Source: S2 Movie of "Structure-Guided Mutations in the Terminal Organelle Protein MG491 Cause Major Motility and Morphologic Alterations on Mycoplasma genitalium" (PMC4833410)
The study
The authors solve the crystal structure of MG491, a proposed component of the cytoskeleton of the terminal organelle (a membrane protrusion involved in adhesion and gliding), and use it to design altered versions of the protein. They put each version into bacteria lacking the gene and examine motility and cell shape.

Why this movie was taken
It shows strain Δmg491-mg491cat, the null mutant given back an unaltered MG491 gene on a mini-transposon, for comparison with wild type (G37) and the altered versions. Cells were grown overnight on ibiTreat slides in SP-4 medium and filmed at 37°C and 5% CO2 on an inverted microscope. Single greyscale panel, no fluorescent marker; bacteria appear as small dark bodies on grey. The contrast mode is not stated for this movie (probably phase contrast). Methods give one image every 2 s for 2 min, matching the 61 frames; no clock is printed. Scale bar 5 µm.

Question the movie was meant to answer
Do cells of this strain move over the surface, and if so how many, how fast, and with what pauses?

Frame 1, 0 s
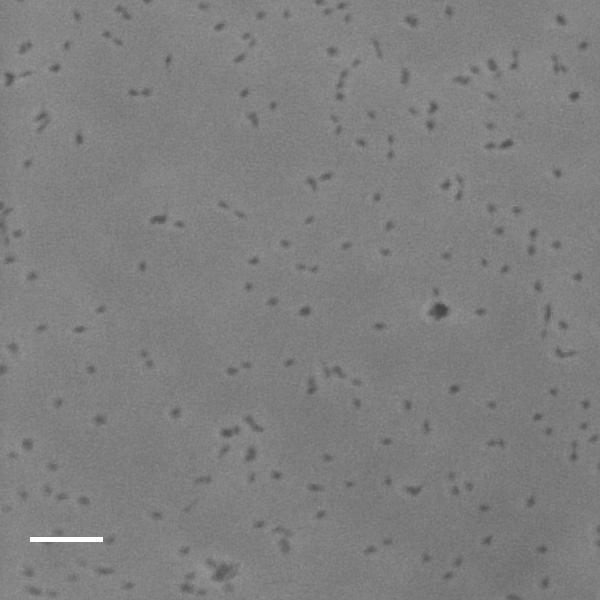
These are *Mycoplasma genitalium* cells, tiny bacteria without a wall, spread over a surface that they normally grip and crawl along. Each cell's terminal organelle, a protrusion at its leading end, carries the adhesins P140 and P110 around an internal cytoskeletal core. In earlier work, this organelle held the cell to its substrate and drove gliding without flagella or pili, at about 0.15 µm/s in wild type (PMC2759538), often along curved paths. MG491 is thought to belong to the base of this machine, where it probably helps couple organelle to cell body; organelles can break away and glide off alone when it, or the related P41 of *M. pneumoniae*, is missing (PMC4923136). Here the null mutant has unaltered MG491 back, so the experiment asks whether the protein alone restores movement.

The population is sparse and well dispersed. Most cells lie singly, roughly 0.6 µm long, while others sit in pairs or short chains, which could be dividing cells or chance neighbours. Only a few have gathered into larger clumps, so most have open surface ahead of them. Their similar focus fits attachment to the slide, but one frame cannot separate gliding cells from paused ones, and the organelles are too small to identify here.

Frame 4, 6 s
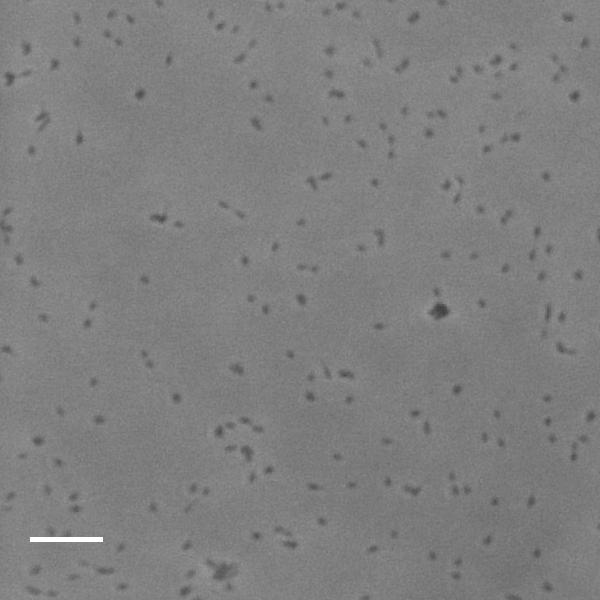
Many cells of the complemented strain are gliding, so the machine is working with unaltered MG491 back. Individual cells advance step by step over successive images, some along bending paths, and cover up to nearly 1 µm in 6 s, roughly 0.1–0.15 µm/s, in the range known for this species. Close neighbours head different ways while others, including several pairs, hold their place. That argues against fluid flow or stage drift, and the sustained progress is unlike the jitter of a loosely tethered cell. The energy probably reaches the surface through repeated binding and release of the adhesins, but nothing here shows that cycle.

Crawling also reshuffles contacts: two cells in one loose pair close up until they look like a single body, while another compact group opens into separate cells. At least some of the pairs and chains seen at the start were therefore chance neighbours rather than dividing cells. The stationary cells could be paused or non-motile; 6 s is too short to tell.

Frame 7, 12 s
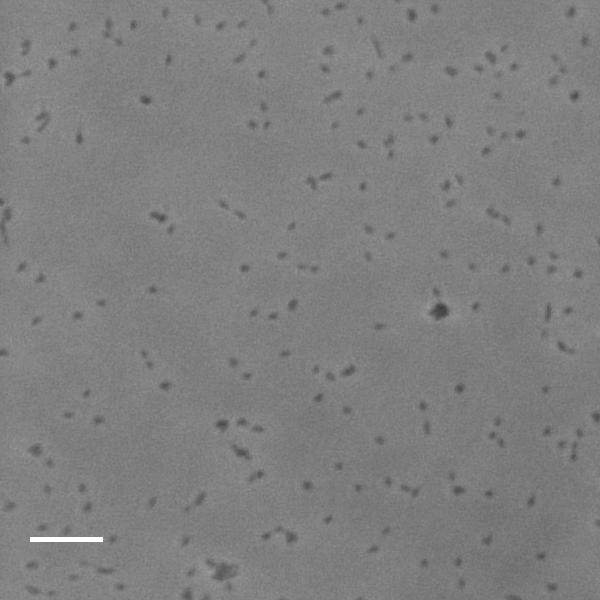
The complemented cells keep gliding, and steadily: one lone cell advances about 1.1 µm along a nearly straight path in similar steps between images, close to 0.2 µm/s and somewhat faster than the cells noted earlier. That regularity suggests its adhesins bind and release often enough to average into smooth progress at this sampling rate, though the cycle itself is not visible.

Contacts keep changing too. One compact body opens into two cells about 1.4 µm apart, while elsewhere separate neighbours draw together into single bodies. Cells that touch therefore need not stay stuck. Such quick separation most simply means touching cells gliding apart. It could also be daughters finally parting, since gliding is thought to help pull them apart in this group, but it is too fast to be a whole division.

Several pairs, a few single cells and the large dark clump remain in place among moving neighbours. Such cells may be in long pauses or unable to glide.

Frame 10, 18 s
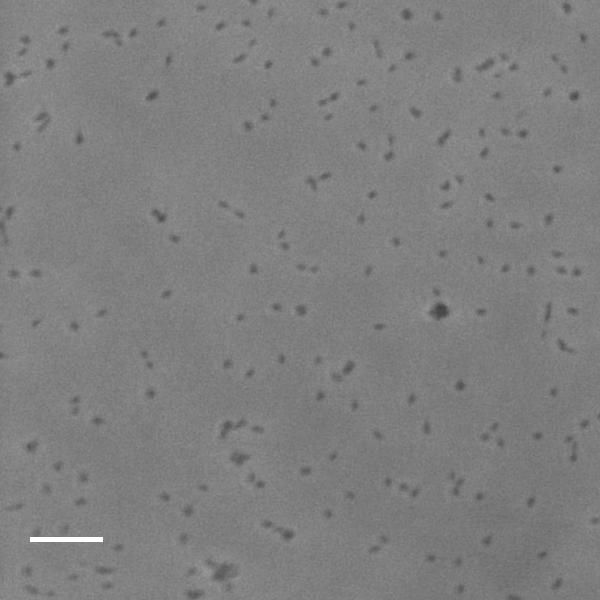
The complemented cells can steer as well as advance. One lone cell glides about 0.2 µm/s, starting along a nearly straight line and then bending sharply to one side without stopping. In this species, curved paths have been linked to the curvature of the terminal organelle. A bent organelle pulling off the body axis could produce this turn, but uneven grip on the surface or organelle-to-body coupling could too.

Gliding also pulls groups apart. An elongated body opens within 2 s into two cells, which end about 1.8 µm apart, and a compact body elsewhere sends two cells in nearly opposite directions. In one small cluster, a cell swings outward while its neighbours barely move, probably because contact limits its travel. Traffic runs the other way as well, with two separate cells closing into one compact body.

Several spaced pairs, a few single cells and the large clump still hold position, which makes brief pauses a weaker explanation but does not show that they cannot glide.

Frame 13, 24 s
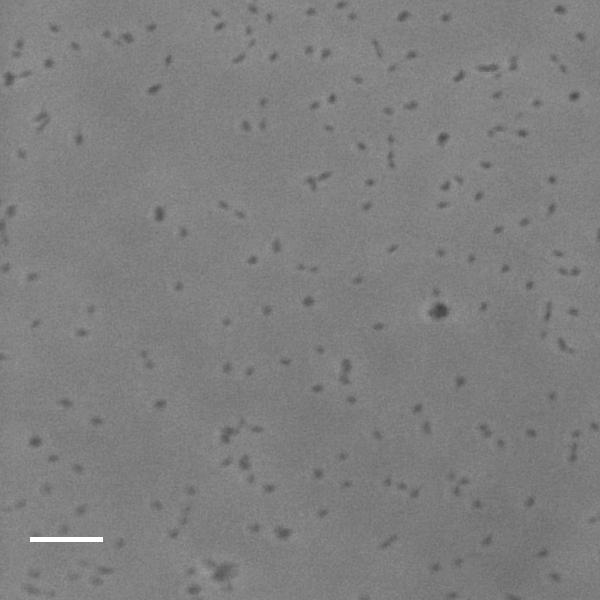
The complemented cells change gliding partners as easily as they change direction, so most contacts look loose. In one close pair, one cell slides about 0.65 µm away while the other barely moves. Moving and resting cells can thus sit side by side on the same patch of surface, pointing to differences between cells in engagement or grip rather than a bad patch of slide. A compact group also sheds a cell within 2 s, which then stays about 1.2 µm from the rest. Conversely, two neighbours close into one body that shifts about 0.7 µm to the side by 24 s.

A lone cell covers about 1 µm, bending its path without a clear stop, so the machinery keeps running through turns.

Several spaced pairs and the large clump still have not moved. In *M. pneumoniae*, gliding can stop while a new terminal organelle forms, so some paired cells might be dividing; firm adhesion or loss of motility would look the same here.

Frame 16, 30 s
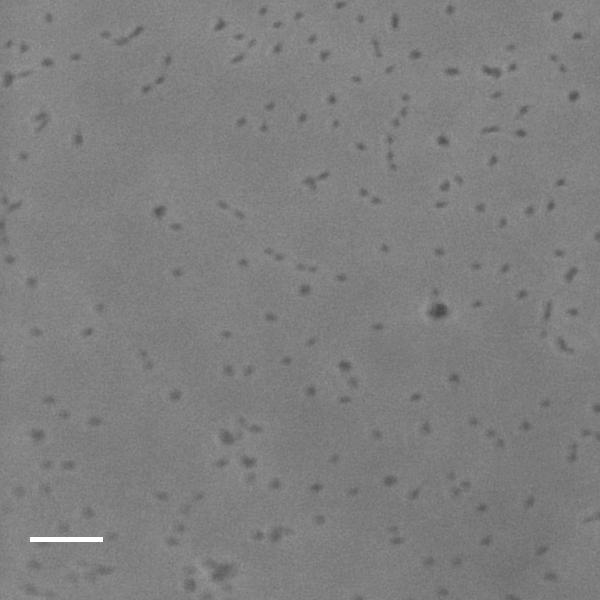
The complemented cells now show where their curved paths lead: most gliders travel in circles. By 30 s about a quarter of the gliders that could be followed without interruption (14 of 56) have turned through a full loop, usually about 0.4–1 µm in radius. One cell loops back without stopping and ends only about 0.6 µm from its start, so net displacement badly underestimates the work done. Steady turning without a wall to steer against suggests a bias built into each cell; organelle curvature is a good candidate, since loss of MG217 in this species changes gliding direction (PMC4923136), but no organelle is resolved here. Pace differs too: one lone cell covers about 1.2 µm in near-equal steps, roughly 0.2 µm/s and among the fastest, while a typical glider manages about 0.11 µm/s.

Chance encounters also build multicellular shapes. Two cells about 1 µm apart close into one body by 28 s, and a gliding single lines up with neighbours as an apparent chain, so neither form is proof of division. Elsewhere, at least two elongated bodies open into separate cells.

Several spaced pairs, some singles and the large clump have now held position for 30 s, favouring long pauses, firm anchoring or non-motility, which still look alike.

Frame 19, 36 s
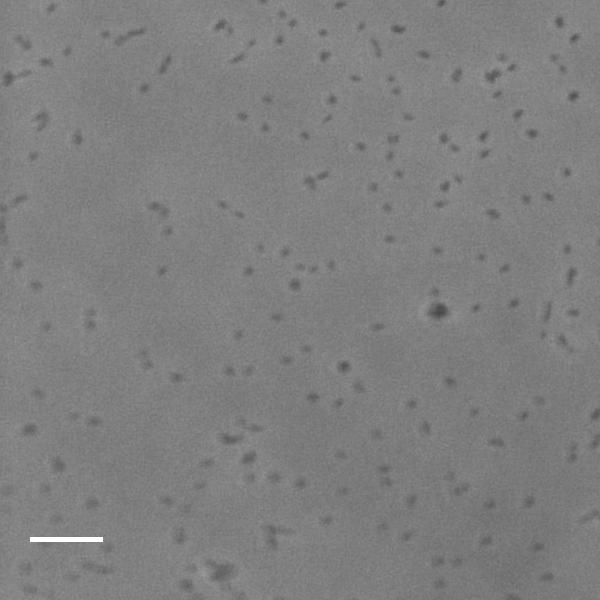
The complemented cells in a curved string of six now show that they glide independently. Over 6 s its outer members move off in different directions by about 0.5–0.8 µm, and a third slides roughly 1 µm down to meet two that stay put. The string was therefore mostly loose neighbours, each with its own engaged machinery or none. Elsewhere two singles about 1.9 µm apart approach in even steps and meet, while a compact body opens within 2 s as one cell creeps about 1 µm from a nearly fixed partner.

At least two elongated bodies swing through close to a right angle while shifting only about 0.5 µm. This need not be a second kind of movement, because gliding round a very tight circle would look the same; a gripping organelle acting as pivot, or joined cells pulling in different directions, are also possible. Their length, about 1.1 µm, matches that of *M. genitalium* cells in cytokinesis (PMC8475190), so each could be a dividing cell or two touching ones.

Stillness is not always permanent: a lone cell that has held its place since the start moves off at about 30 s and travels some 0.9 µm by 36 s. Several spaced pairs, some singles and the large clump remain still.

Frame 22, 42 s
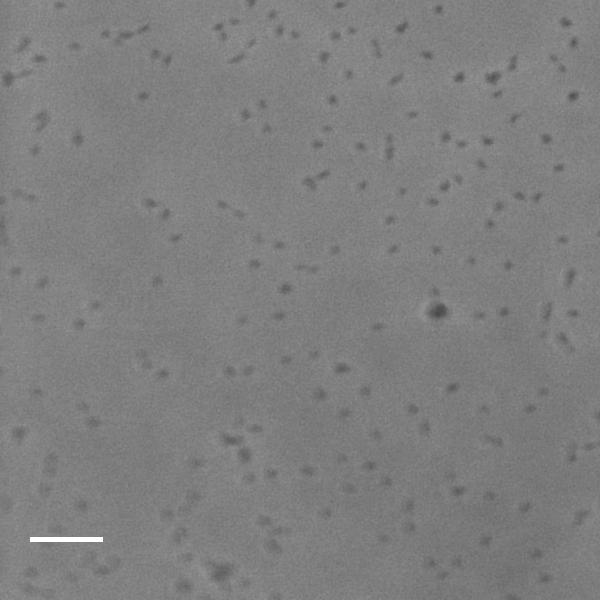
The complemented cells now offer another explanation for some of the pivoting bodies: two gliders crossing paths can look like one body that turns. Two cells touch at 36 s, overlap as one body, and part again by 42 s, so the long axis of their joint outline swings through a large angle while each may simply be keeping to its own arc. In reverse order, two neighbouring cells close up within 2 s and then tilt together as one elongated body, which may also involve unequal pulls. Elsewhere an elongated body keeps turning steadily without opening, so tight circling by a single unit remains possible too.

Three nearby cells draw into a straight row within 4 s, another apparent chain made by movement rather than division. Meanwhile a lone cell covers about 1.2 µm in near-equal steps, still about 0.2 µm/s, so gliding shows no general slowing.

A second lone cell, still since the start, begins to glide at about 40 s and has moved roughly 0.5 µm by 42 s. A halt of that length can therefore be a pause, although several spaced pairs, a few other singles and the large clump have yet to move.

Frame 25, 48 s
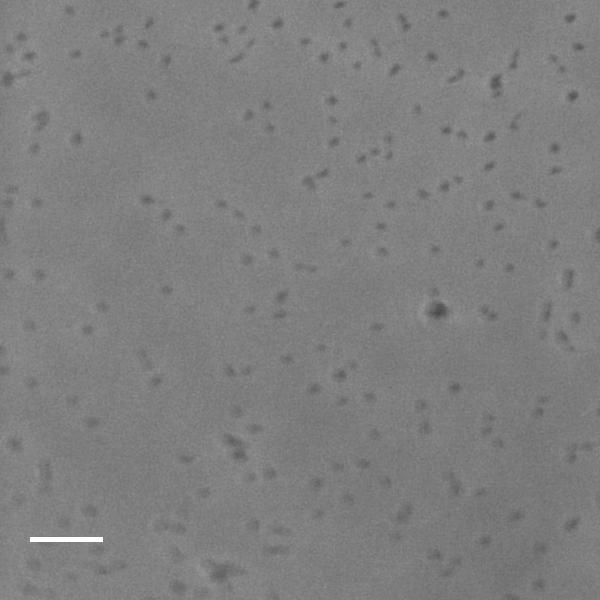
The complemented cells take apart a row as readily as they built it, so even aligned contacts create no lasting bond. The vertical row of three present at 42 s kinks by 44 s, then one cell slides out sideways. By 48 s it lies about 1 µm from its two former partners, a spaced pair that has held its place since the start. The row was thus a glider passing a fixed pair. Its own continued gliding is the simplest reason for the release, though loosening adhesion would look the same.

Right beside them, a lone cell that has been still since the start sets off at about 43 s and travels roughly 1 µm by 48 s at ordinary gliding speed. It joins the two earlier starters in showing that machinery idle for 30–40 s can engage again, on a patch of surface where its neighbours do not move.

Beside the large motionless clump, two singles close from about 1.7 to 0.6 µm in steps and meet, so the surface there still supports gliding. That makes a local surface fault a poor explanation for the clump's immobility; mutual adhesion or opposing pulls among its cells are more likely, but unproven.

A lone cell covers about 1.25 µm in three near-equal steps, still roughly 0.2 µm/s, while several spaced pairs remain still at 48 s.

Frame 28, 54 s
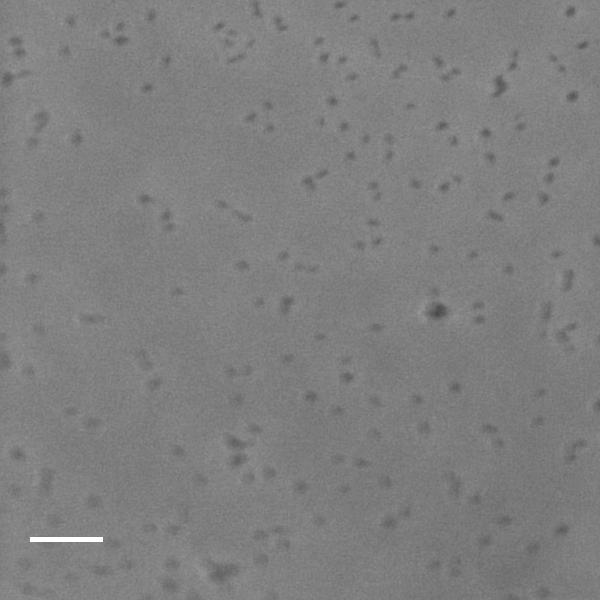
The complemented cells circle in either direction, and those followed since the start mostly keep to one side. Two neighbours leave a spaced pair, and both bend to their right as they go; one travels about 1.2 µm, near 0.2 µm/s, without stopping. Another single arcs left. Opposite turns in one field argue against a shared push from the medium, and fit steering set within each cell, perhaps by organelle curvature or body coupling. The pair they leave stays about 1.2 µm apart, unmoved beside working gliders.

Gliding can also switch off. A lone cell that was among the fastest at 36 s slows after about 46 s and is at a halt by 52–54 s, with open surface around it and no cell touching it. A block by neighbours is therefore unlikely, and a pause in the machinery or a firmer grip fits better.

Contacts remain brief. The two cells that met beside the large clump swing round and lie about 1 µm apart by 52–54 s, while two others close steadily from 1.7 µm into one elongated body. Three cells also draw into a loose file. The large clump and some singles still hold position.

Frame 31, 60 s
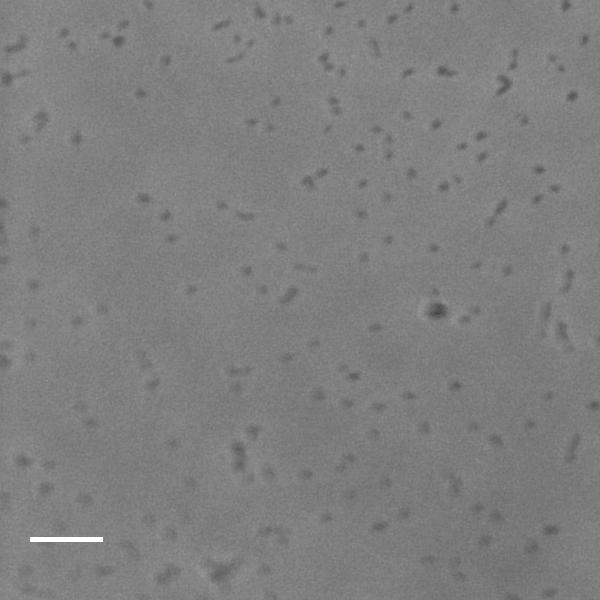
A minute in, the complemented cells still glide without general slowing, and about three-quarters of the gliders followed throughout (43 of 56) have now closed at least one loop. Neighbours choose directions for themselves. Two cells about 0.8 µm apart leave in nearly opposite directions and end about 1.9 µm apart. Just beside them, a group of three disperses three ways, each cell covering roughly 0.7–1 µm. The loose file seen at 54 s also comes apart as its end cell curves away at about 0.2 µm/s. Such divergence fits an engine and heading set within each cell, and circling explains why so many meetings are short: each cell's own curve soon carries it off.

Gliders can also fall into step. In one pair, the leading cell swings round from lying crosswise while the follower catches up; by 58 s they lie end to end, then advance together along their shared axis. Matching headings, light adhesion or pushing from behind could each explain this.

Several spaced pairs and the large clump remain still, even as a single cell glides about 1 µm toward the clump.

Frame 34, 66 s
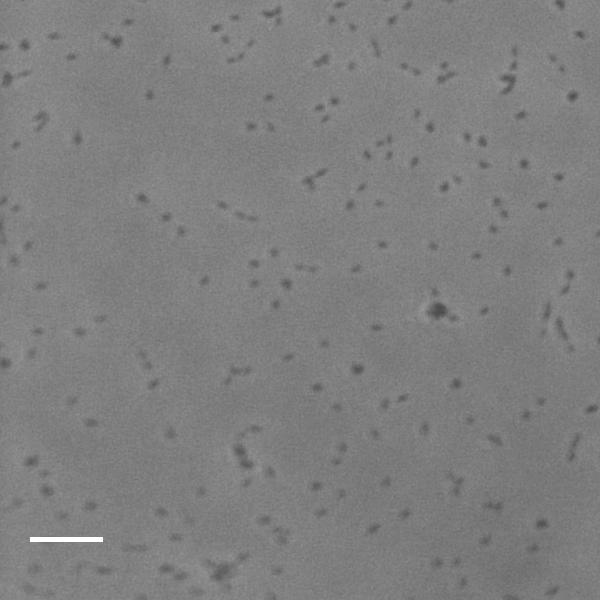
The complemented cells keep breaking and making contacts while gliding at unchanged speeds. A pair beside the large clump parts in opposite directions, from about 1 to 2 µm. One cell retreats into open surface, and the other creeps about 0.8 µm until it touches the clump. If it stays, growth by capture of passing gliders would become a plausible origin for such clumps; 2 s of contact at most cannot show this.

Another elongated body swings through roughly a right angle by 64 s, then resolves into two cells about 0.9 µm apart, again favouring paired gliders over one pivoting cell. Sharper focus at 66 s may help reveal that gap. A second elongated body opens by 62 s, and its cells are about 1.6 µm apart by 66 s, a widening that focus cannot explain. Two other neighbours close into one compact body.

A lone cell still covers about 1.1 µm at nearly 0.2 µm/s, while several pairs and the clump itself remain fixed.

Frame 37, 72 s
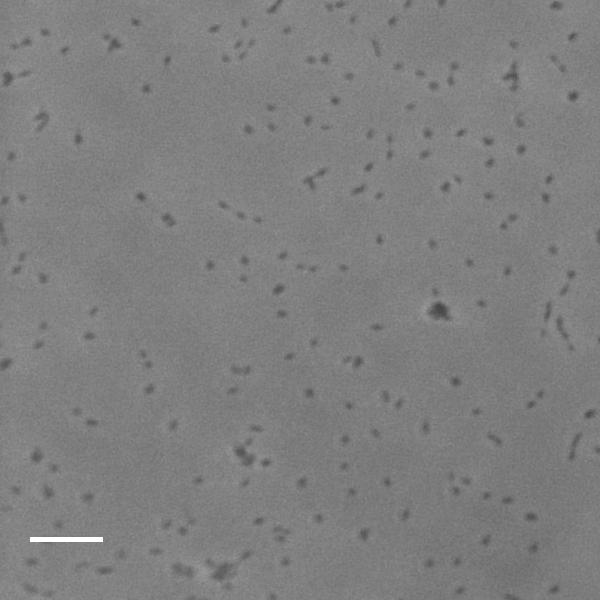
The complemented cells have now added a glider to the large clump. The cell that had just touched it at 66 s presses closer over the next images and by 72 s is only a bulge on the clump's edge. Contact of about 6 s, with no rebound, strengthens capture as a way such clumps grow, but many free pairs have parted after similar times, so the adhesion need not last.

The lone cell that halted at about 52 s restarts at about 70 s, so a single glider has now been seen to run, stop for roughly 18 s and run again. Pausing is therefore part of normal behaviour here, at least for some cells, and does not mean lasting loss of motility.

Still and moving cells sort themselves sharply in a group of four. Two stay about 1.1 µm apart while the other two leave in nearly opposite directions, their separation doubling from about 1.1 to 2.3 µm. Engagement thus still looks set cell by cell. In a row of three, the top cell departs while the remaining two draw together, a change of partners without any pause. Two more neighbours join end to end by 70 s and then tilt as one body.

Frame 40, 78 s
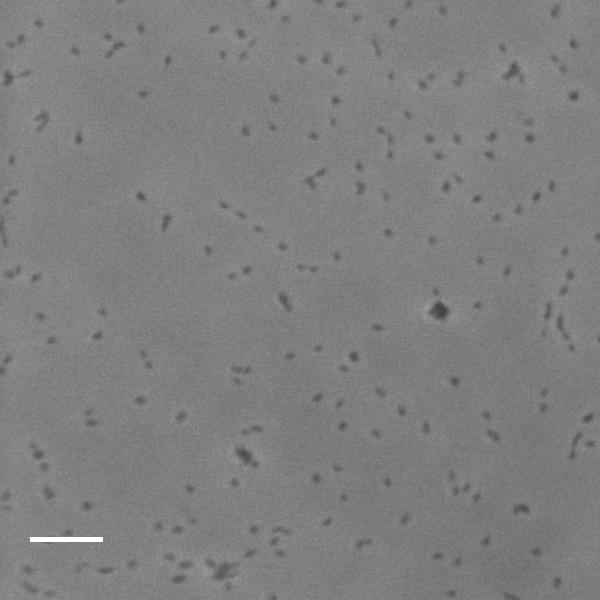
The complemented cells can now be seen passing one another without sticking. Two neighbours approach on offset lines, lie side by side at 76 s, then continue in opposite directions, each covering about 0.8 µm in 6 s. Contact or near-contact is therefore not enough to hold a glider; whether cells join probably depends on the angle of meeting and where adhesins touch.

Other encounters end in contact. Two singles about 1.9 µm apart meet by 76 s and form a bent body, and another pair closes stepwise from 1.7 µm into one elongated body. A glider also reaches a still, spaced pair without shifting it, so those two seem firmly held. Elsewhere a pair opens from about 0.8 to 1.6 µm.

The large clump becomes more compact by 78 s, and no cell is seen leaving it. The newcomer has probably been held for about 12 s, which modestly strengthens capture. A smaller group also draws in one neighbour while another leaves it.

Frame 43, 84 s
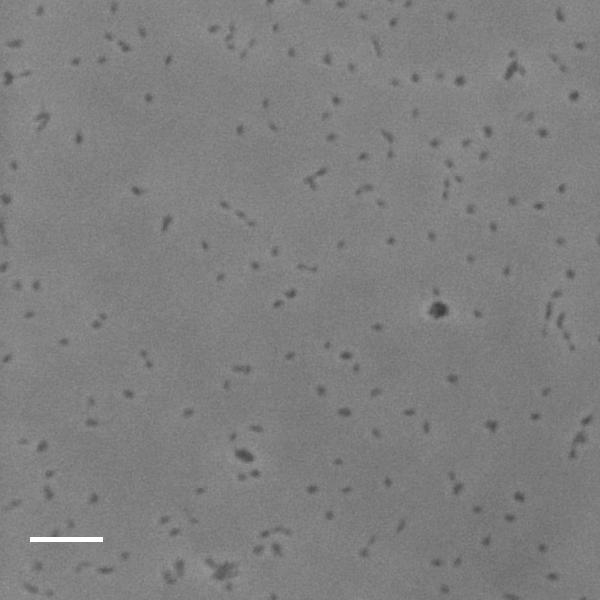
The complemented cells treat clumps much as they treat pairs: joining one need not be permanent. A smaller elongated clump loses the cell at its end, which lies clear of it by 84 s while a passing single draws up alongside. The large round clump releases nothing, so its newcomer has probably been held for about 18 s; whether a cell stays may depend on how many contacts it makes.

Paired gliders show the range of outcomes. One elongated body swings through nearly a right angle as it opens into two cells about 1.1 µm apart, as would two gliders pulling differently or simply following different arcs. The bent body present at 78 s splits by 82 s to about 1.6 µm, while another pair closes from 1.4 µm into one body.

Four cells in a loose diagonal row also diverge. The outermost, one of the fastest in the field, follows an arc of about 1.2 µm and returns almost to where it was at 48 s, a lap of about 36 s. In contrast, a tight circler stops at about 78 s, just after another cell passes within about 1 µm, and is still in place at 84 s. Contact might have triggered the halt, or the timing may be chance. Several spaced pairs remain fixed.

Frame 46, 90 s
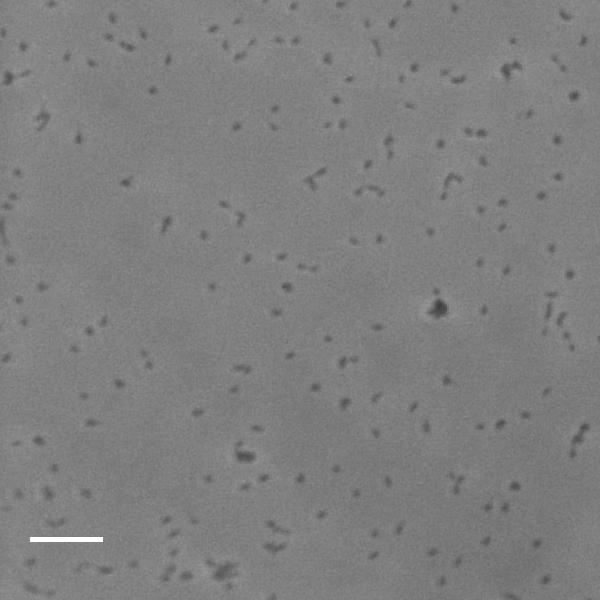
The complemented cells keep gliding at about the same speed, and gliders now dock among cells that stay put. In a group of four, one cell advances about 1 µm in even steps into the gap between three still neighbours, making a hook. Nearby, a single covers about 0.7 µm to extend a still, elongated body into an arc of three. In neither case does the arrival visibly shift the others, which fits firm anchoring, though gliders may simply push too weakly to dislodge them.

The smaller clump exchanges members: a single closes onto its edge while the two cells on its far side move off. The large clump still releases none, but its outline shifts from round to more angular, so its members may be tugging at one another in place, unless focus explains it.

Elsewhere a compact body opens into two cells about 1.4 µm apart, while another pair closes from 1.7 to about 0.85 µm. Several spaced pairs remain fixed.

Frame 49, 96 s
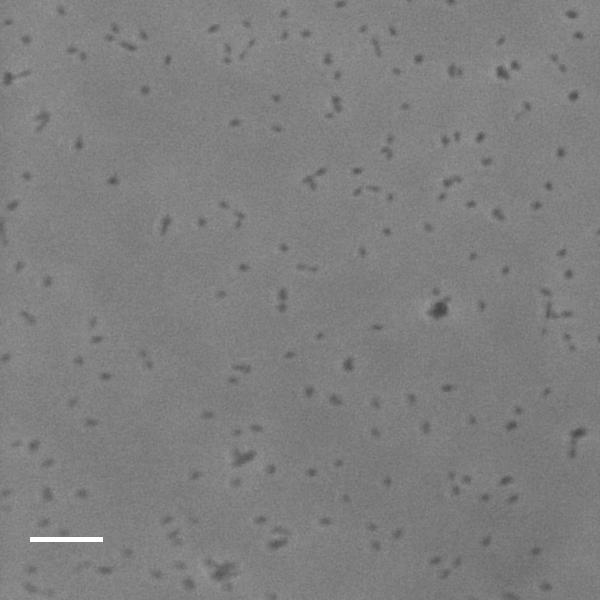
The complemented cells keep gliding, and anchored neighbours hold firm whether gliders arrive or leave. In the arc of three seen at 90 s, the end cell slides about 0.7 µm away by 96 s while the other two barely shift, so that contact was brief. Elsewhere a spaced pair travels toward a still cell; the leading glider covers about 1.1 µm and docks against it without moving it.

Partners also change in one run: a cell leaves its close neighbour, opening the gap from about 0.9 to 1.6 µm, and comes within about 0.8 µm of another. Two singles nearby close steadily from 1.7 µm into one elongated body.

A curved body folds until its cells lie side by side, probably because only loose contact joins them. The large clump shows a small projection at its edge by 96 s, perhaps a member working outward, but none has left. Several spaced pairs remain fixed.

